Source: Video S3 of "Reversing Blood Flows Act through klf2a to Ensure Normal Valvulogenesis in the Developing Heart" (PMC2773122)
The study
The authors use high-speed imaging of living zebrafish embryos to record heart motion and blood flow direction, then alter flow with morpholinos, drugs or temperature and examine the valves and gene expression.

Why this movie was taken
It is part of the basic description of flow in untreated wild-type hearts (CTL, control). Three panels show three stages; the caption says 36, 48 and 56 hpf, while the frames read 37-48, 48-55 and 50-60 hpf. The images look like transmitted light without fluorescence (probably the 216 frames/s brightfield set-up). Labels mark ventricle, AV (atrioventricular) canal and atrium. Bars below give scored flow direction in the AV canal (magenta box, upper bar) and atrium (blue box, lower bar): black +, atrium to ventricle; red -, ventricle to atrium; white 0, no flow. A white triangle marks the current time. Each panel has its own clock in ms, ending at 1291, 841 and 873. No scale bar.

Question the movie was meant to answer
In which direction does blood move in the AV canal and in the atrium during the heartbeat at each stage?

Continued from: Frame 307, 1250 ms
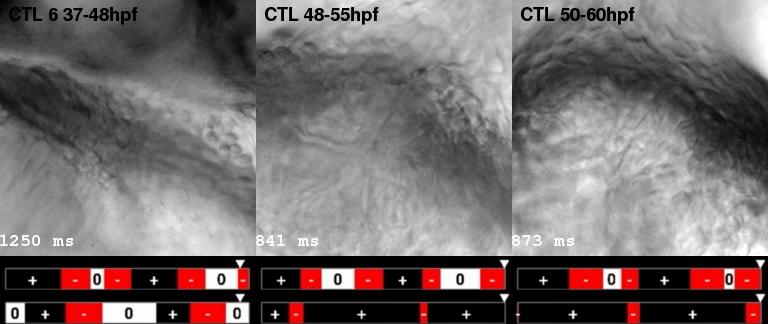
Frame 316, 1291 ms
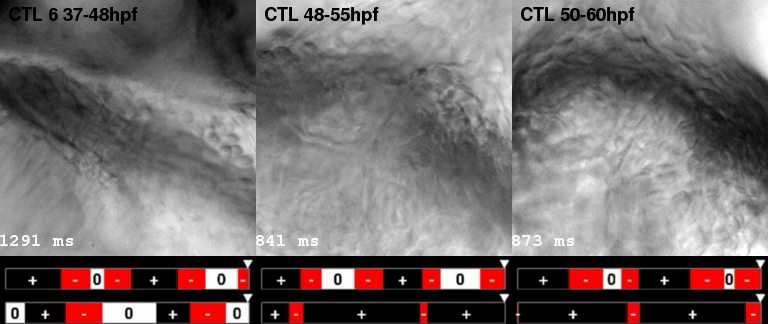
The youngest heart ends its recording in the second step of reflux, and two red cells show it. The first drifts the last cell diameter or so and stops near the canal's atrial end by about 1277 ms. A second shoots in from the ventricle at about 1255 ms and halts just behind it by about 1282 ms. The rounded red cells in the atrium barely shift over 41 ms, and the lower canal wall and granular cluster hold position. The leak is therefore fast but brief and probably small in volume, absorbed in the canal without displacing the atrial pool, which fits an atrium scored still.

Over one complete beat, from one first-step reversal to the next, the canal is scored reversed for roughly half the beat in the youngest heart and two-fifths in the two older ones. Backflow is thus a regular part of these untreated hearts before leaflets mature. The atrium differs more: it stands still for nearly half a beat in the youngest, but moves blood forward almost continuously in the older two. These are durations, not volumes, from one heart per stage.

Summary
The early zebrafish heart fills its ventricle through an AV canal that still lacks mature leaflets, so its one-way flow is incomplete. In each heart, the canal is scored through the same cycle: forward flow, reflux, a pause, then second reflux.

In the youngest heart (about 620 ms per beat), red cells stream toward the ventricle from 0 ms and stop by about 270 ms. Others then stream back through the canal (about 282-359 ms). A wedge and bands cross the canal (455 ms) during the scored pause and fade by 514 ms. In the second reflux single cells shoot back from about 541 ms, stop in the canal, and are drawn forward again from about 655 ms. The cycle repeats, with visible reflux at about 900-1005 ms, a longer pause from about 1065 ms, and two more leaking cells from about 1223 ms.

The older hearts beat faster (425-435 ms). In the 48-55 hpf heart, atrial red cells crowd during the pauses (about 205-320 and 618-755 ms) and thin out during filling by 491-523 ms. In the 50-60 hpf heart, the pauses are shorter (about 310-370 and 740-780 ms), and moving folds probably mark canal wall. Ventricular contraction probably drives reflux before the canal seals.

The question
The movie answers this well for the youngest heart and partly for the others. By the scoring, canal flow is forward for 39%, 32% and 43% of a beat, from youngest to oldest, and reversed for about 49%, 41% and 42%. The youngest atrium has forward, reversed and still phases; the older two move blood forward almost continuously, with brief reversals.

In the youngest, individual red cells can be followed forward and backward in the canal, supporting forward flow and both steps of reflux in each beat. In the older hearts, atrial emptying (48-55 hpf, 455-523 ms) supports forward flow indirectly and reflux rests on scoring, because crossing cells cannot be singled out. With one heart and about two beats per stage, stage differences remain tentative: another movie of this study labels a 48 hpf heart at 2.4 Hz only 22% retrograde, with no first-step reflux.

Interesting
1. The youngest canal is forward for at least 100-130 ms before its atrium is scored forward. A cell parked in the canal moves first (about 655 ms), then atrial cells creep after it, and one is crossing the canal by about 750-790 ms. Ventricular relaxation may draw blood in first, or atrium outside the box may contract. Fairly sure of the timing, unsure of the cause. Test: calcium imaging of both chambers with red-cell tracking.

2. Brief atrial reversal changes its place in the beat. It follows canal reversal by 25-65 ms in the youngest, precedes it by about 10-40 ms at 48-55 hpf, and comes at the end of reflux at 50-60 hpf. It may reflect returning blood, late atrial squeeze and atrial contraction onset, respectively. Low confidence with one heart each. Test: simultaneous venous-inlet and canal velocimetry in many embryos.

3. The youngest heart's two reflux steps differ. The first carries a stream of cells; the second follows a pause of 75 or 170 ms and carries single cells fast (seven to eight cell diameters in 23 ms in one case) that stop in the canal while the atrium stands still. A small leak through a partly opened canal would fit. Confident of the movement, moderately of the cause; wall contact could leave focus unseen. Test: fast light-sheet imaging of labelled endocardium and red cells over many beats.

